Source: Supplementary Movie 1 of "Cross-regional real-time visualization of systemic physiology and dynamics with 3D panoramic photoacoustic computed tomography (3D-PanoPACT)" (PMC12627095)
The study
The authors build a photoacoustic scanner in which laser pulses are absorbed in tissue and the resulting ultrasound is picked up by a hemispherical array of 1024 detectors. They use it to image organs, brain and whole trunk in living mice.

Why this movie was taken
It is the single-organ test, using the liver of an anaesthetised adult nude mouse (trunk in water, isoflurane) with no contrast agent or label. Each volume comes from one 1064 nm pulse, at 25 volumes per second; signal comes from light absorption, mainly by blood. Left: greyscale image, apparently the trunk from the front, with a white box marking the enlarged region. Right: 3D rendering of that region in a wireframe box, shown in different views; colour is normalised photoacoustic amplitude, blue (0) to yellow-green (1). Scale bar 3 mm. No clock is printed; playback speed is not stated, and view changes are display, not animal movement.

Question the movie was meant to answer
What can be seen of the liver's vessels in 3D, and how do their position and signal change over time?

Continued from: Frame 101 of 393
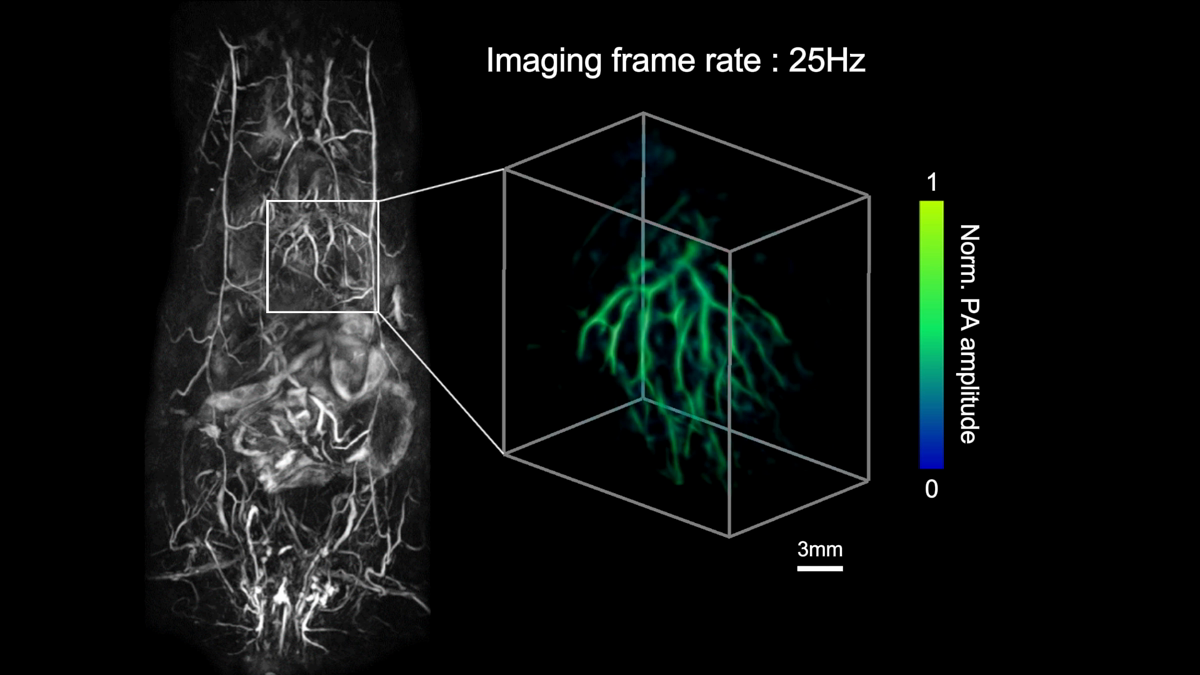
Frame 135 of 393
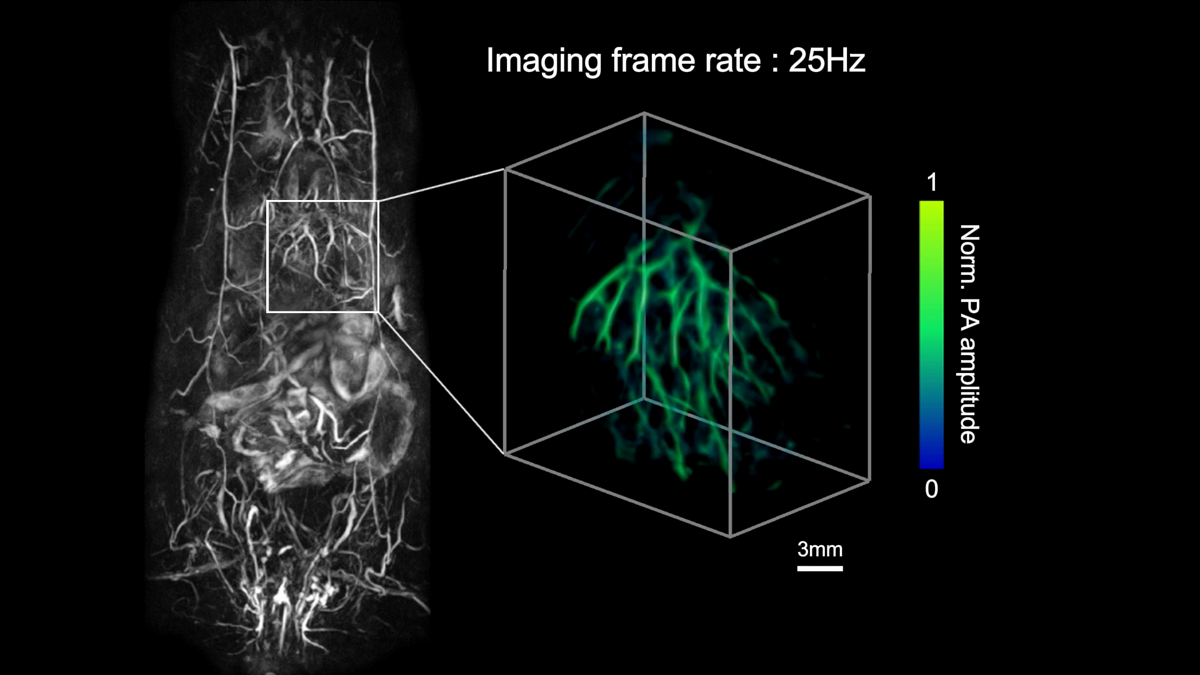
The liver finishes its second passive recoil and then rests at end-expiration, with the diaphragm presumably relaxed between breaths. Its forks and near-side branches move about another 1 mm headward in projection by about frame 105–107, then creep only slightly before settling near frame 112. The upper tree moves together, so there is no sign that the liver lengthens; the lowest ends again lie at the tailward limit of the imaged volume. The main tree then keeps nearly the same place for about 0.5 s of different volumes, through frame 131.

The curved apical trunk is continuous again, while the headward patch shrinks to a faint spot, both as after the first breath. Fine tailward and far-side vessels return gradually as the liver settles, together with a smaller brightening of the trunks, then flicker while the trunks hold still. Local refilling is possible but not shown.

At frame 132 the recording jumps back to its first volume and begins again; the tiny sideways shift of the tree there comes from that restart, not from a breath. The end of this pause was therefore not recorded, so its length and the next breath's timing are unknown. What follows repeats the same moments of the animal's life.

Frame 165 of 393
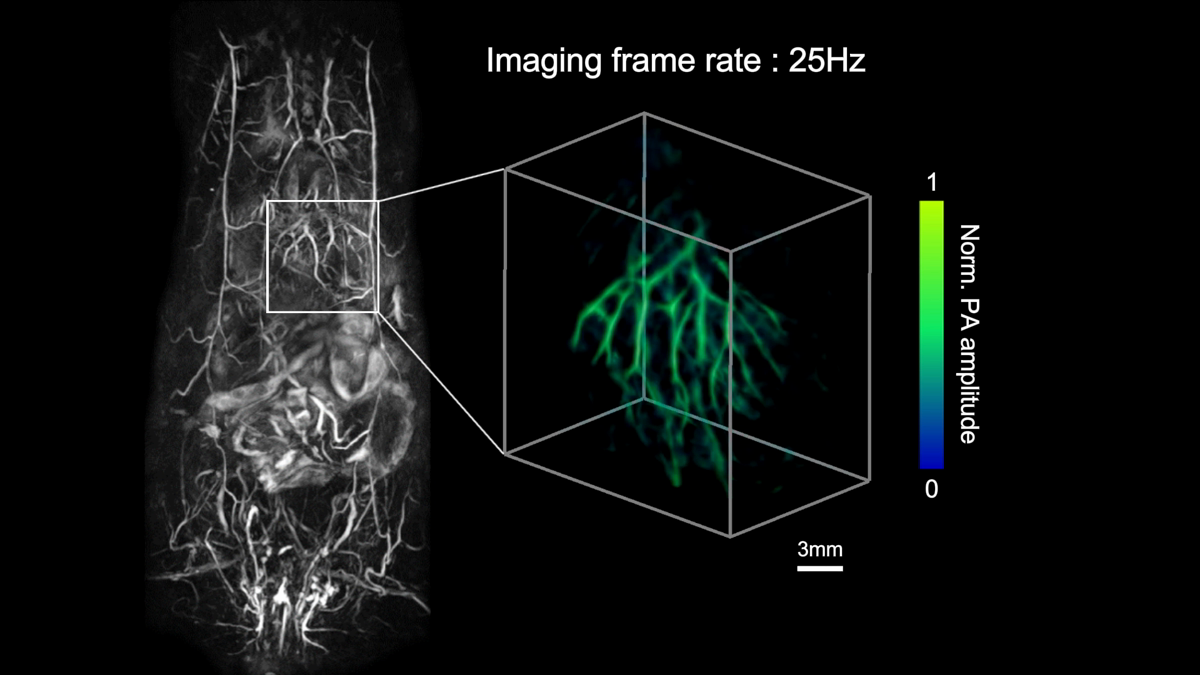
The recording is replaying the first rest and the first inspiratory onset, so the liver shows nothing new here. Its trunks and forks hold the same places as before until frame 163, then shift about 0.9 mm tailward in projection by frame 165, exactly as at frame 34. Far-side outer parts and fine tailward vessels fade as they did then. The spacing of about 70 frames from the second breath to this onset spans the restart and says nothing about the animal's breathing rhythm; only the 58-frame interval between the two recorded onsets does.

During the rest, the tailward far-side patch flares near frames 145, 151 and 155 and is nearly absent between them, repeating its earlier flares. It might be neighbouring stomach or gut crossing the imaged edge, or uneven illumination; with the tree still, it does not mark a breath.

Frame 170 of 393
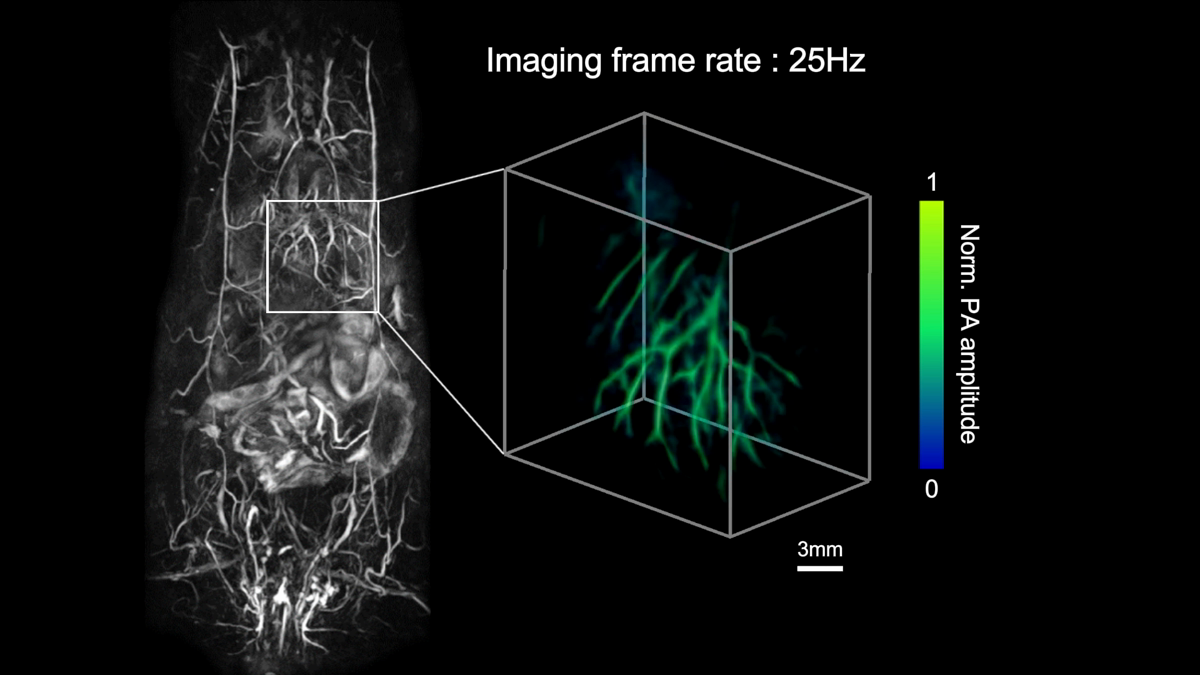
The first inspiratory stroke is shown again, with the diaphragm presumably carrying the liver tailward to the lowest position captured in that breath. The forks travel about 4.3 mm in projection, with about 1.5 mm of sideways shift, in steps of about 2, 1.3 and 1 mm per new volume. The match with the first breath's depth is exact because it is the same breath, so it gives no evidence that breath depth is steady or that a longer pause left it unchanged. The largest step, near 50 mm/s if no volume was skipped, shows that inspiration can move the liver about as fast as recoil does.

The tree keeps its branching order while fine tailward vessels thin out. The parallel vessels are clear by frame 168 and keep nearly the same place afterwards, including as the headward patch still creeps tailward. That steadiness fits intercostal vessels anchored in the chest wall. The patch's continued descent suggests a heart pulled by the diaphragm, though its identity remains unproven.

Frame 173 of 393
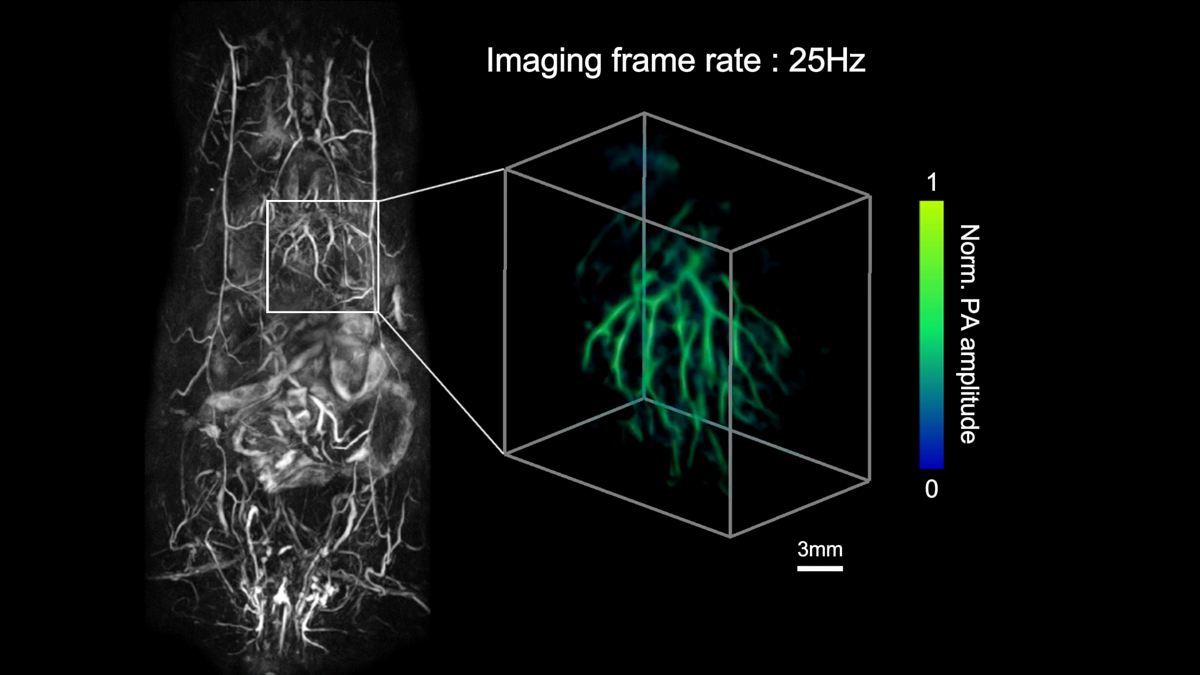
The first recoil is shown again: the diaphragm has probably let go, and elastic recoil is carrying the liver headward. The forks rise about 1.9 mm in projection in the first new volume, swinging back about 1 mm sideways, and about 1.4 mm in the next, so recoil slows only gently over these steps. Nearly 2 mm of the descent remains to be recovered. Slowing as stored tension is spent fits passive expiration.

The far-side branches break into fragments during the fastest movement, then become continuous again with many fine tailward vessels. Single-pulse volumes should have little motion blur, so a brief tilt, or movement out of the imaged or well-lit region, is likelier.

The presumed intercostal vessels mostly fade. The headward patch splits in two and then merges farther headward. This is not a third independent case; a split near the turnaround was recorded in each of the two real breaths, which links it to that phase but does not identify heart chambers.

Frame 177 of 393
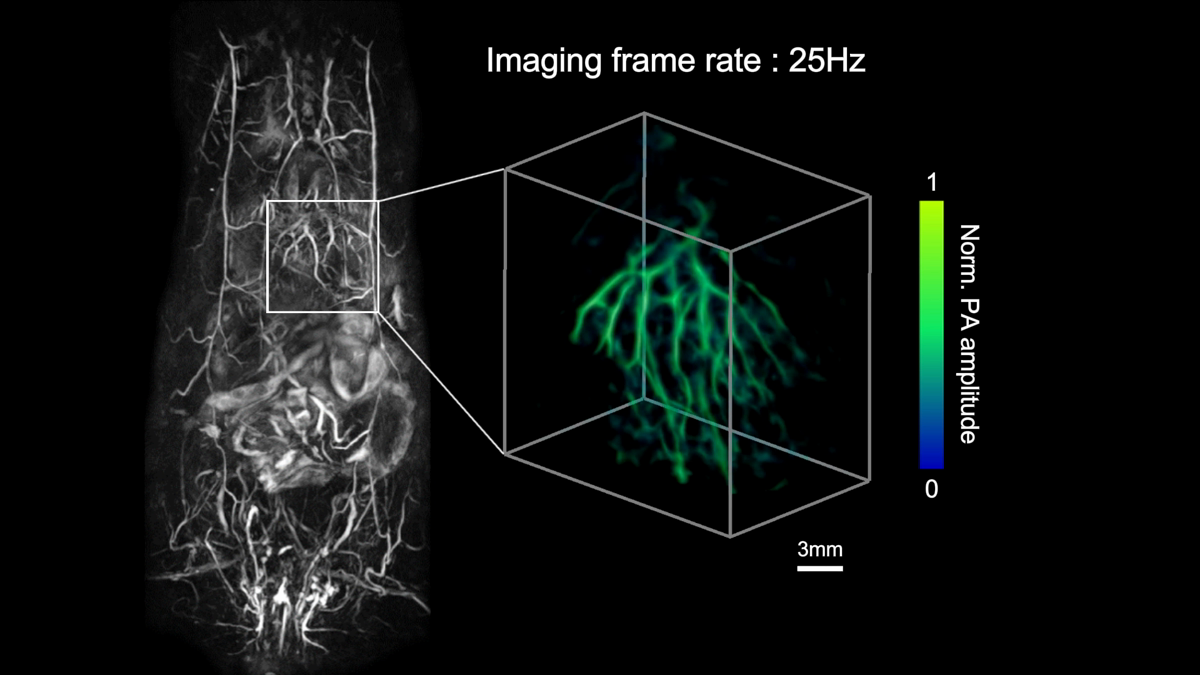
The end of the first recoil is shown again, with the liver settling toward end-expiration as the relaxed diaphragm moves back up. Its main fork rises about 1.1 mm in projection in the first step, then about 0.5 mm over the next two new volumes. With repeated frames left out, the whole recoil slows continuously, as passive recoil should.

The tree moves back almost as one piece. The lowest visible ends stay level because they lie at the tailward limit of the imaged volume, so they do not show the liver lengthening. The curved apical trunk becomes continuous again, and fine tailward vessels return mainly with the largest step. The presumed intercostal vessels persist and only thin out late, while the headward patch shrinks to a small remnant at the volume's head-side edge.

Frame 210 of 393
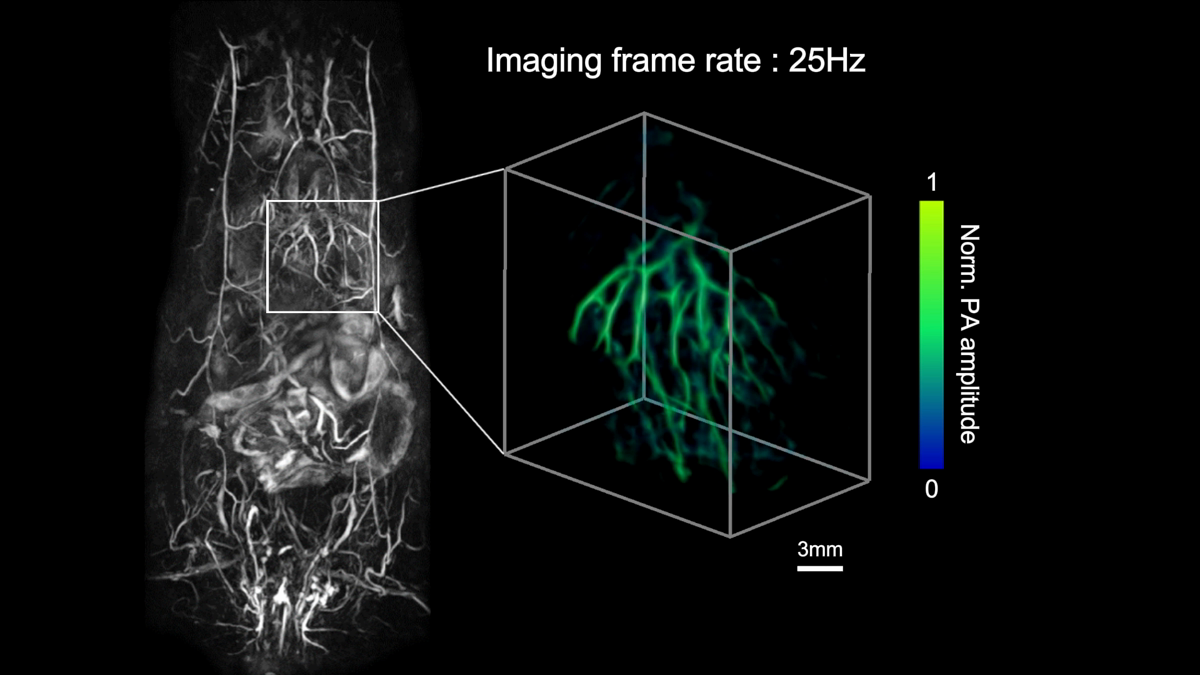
The first end-expiratory rest is shown again, with the liver held where the relaxed diaphragm, elastic lungs and chest wall, and abdominal pressure balance. The main forks, near-side branches and curved apical trunk keep the same place apart from a final creep of about 0.2 mm. Being a repeat, it adds no new evidence on how long or how regular the pauses are.

The presumed intercostal vessels fade to traces soon after the liver settles. Fine far-side and tailward vessels flicker, and dim for one volume at the end; the trunks, though stationary, dip slightly with them. A shared rise and fall in all vessels fits pulse-to-pulse light variation or a common blood pulsation better than local refilling. This dimming does not show that a breath is starting.

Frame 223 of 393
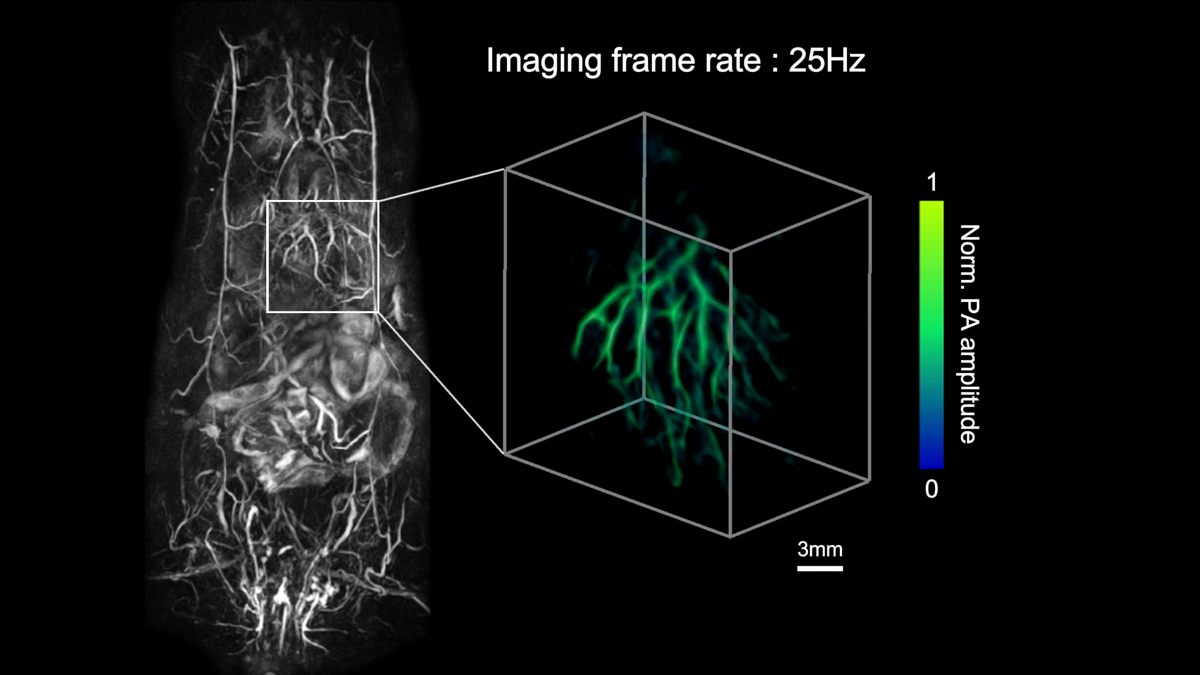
The second inspiration's onset is shown again, with the diaphragm most likely ending the expiratory pause and pushing the liver tailward. The main forks and near-side branches hold still through frame 221, then shift about 1.2 mm in projection within two new volumes, an abrupt start that fits a burst of inspiratory drive from the brainstem. The spacing from the replayed first onset, about 58 frames or 40 different volumes, is the same single interval as before: about 1.6 s, or 37 breaths per minute, if no volume was skipped. It gives no second measurement of the rate.

The liver moves nearly as one piece, and only the lowest visible ends lag, at the tailward limit of the imaged volume. The curved apical trunk fades and fine tailward vessels thin sharply, while the headward patch begins to return. The presumed intercostal vessels have not yet clearly re-emerged, consistent with a stroke at its very beginning.

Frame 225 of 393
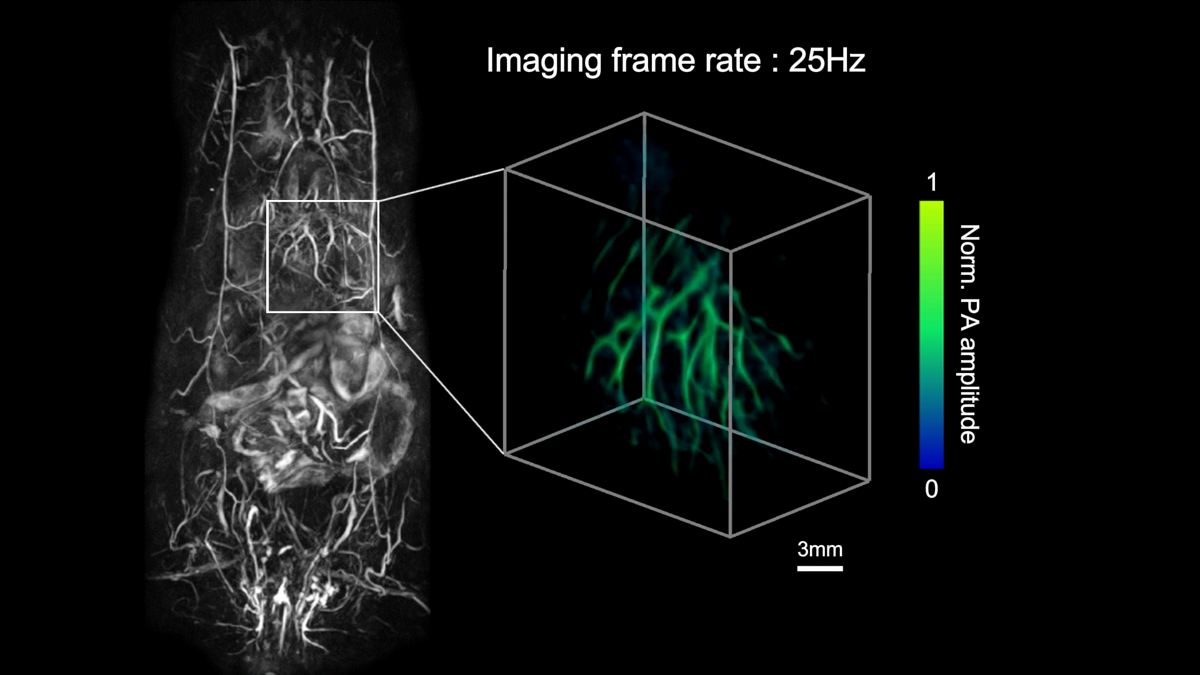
The fast phase of the second inspiration is shown again, with the diaphragm carrying the liver rapidly tailward. The main forks and near-side branches travel together by about 1.7 mm in projection, with about 0.7 mm of sideways shift, in one new volume. That is about 40 mm/s if no volume was skipped. The total so far is about 3 mm, so the stroke may not have peaked.

Fine tailward vessels fade, and their lowest visible ends do not follow the forks, as expected if the vessels slide beyond the tailward limit of the imaged volume. Some far-side branches brighten and sharpen, so movement, tilt or illumination explains the changes better than blood being squeezed out everywhere.

The parallel, presumed intercostal vessels emerge clearly only after the stroke's onset, once the liver has vacated the space. The possible heart signal broadens and extends tailward, consistent with traction from the descending diaphragm.

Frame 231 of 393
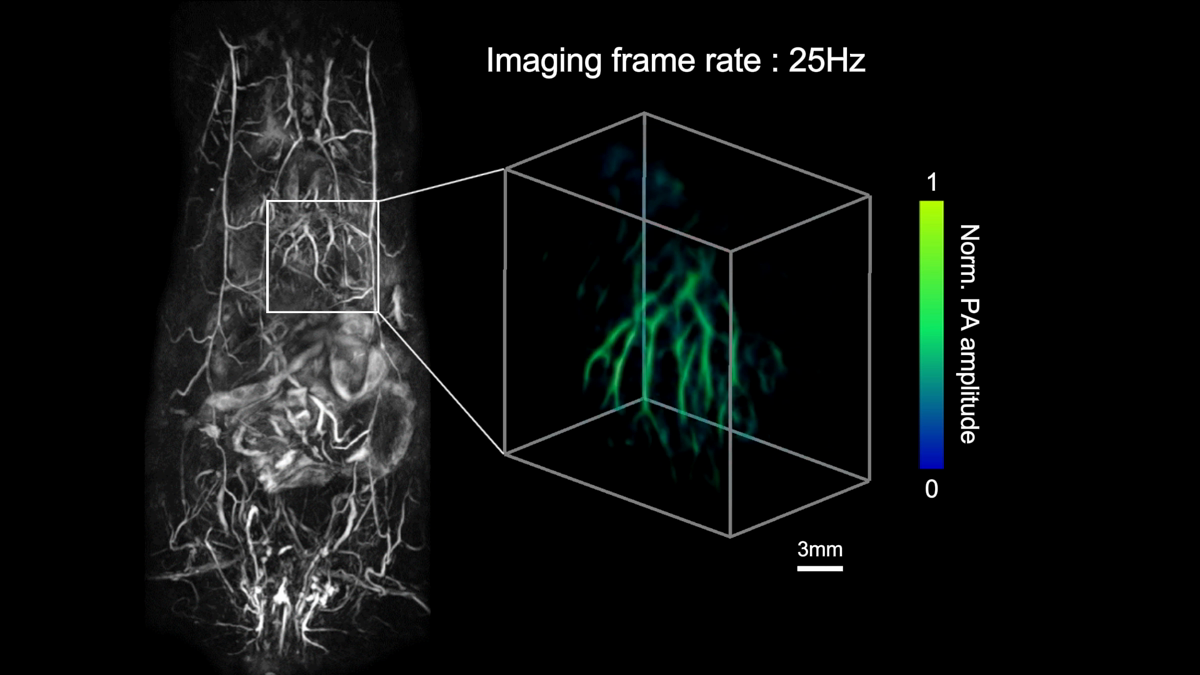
The peak of the second inspiration is shown again: the diaphragm finishes its stroke and is probably already relaxing, so the liver passes through peak descent and starts back headward. The forks and near-side branches descend about another 2.4 mm in projection and are lowest at frames 229–230, about 5.4 mm below rest. In the last downward step the tree also swings about 1.5 mm sideways, back toward its resting line. By frame 231 its forks have risen about 1.9 mm in one new volume. The lobes perhaps tilt as the diaphragm unloads.

The presumed intercostal vessels are clear at peak descent and break up as recoil begins. The headward patch splits in two while the liver is at its lowest point, so in this breath the split begins at the turnaround rather than during the recoil.

Far-side branches had already fragmented during the descent, so that change is not specific to recoil. Main trunks remain visible throughout, favouring movement, tilt or illumination over loss of blood.

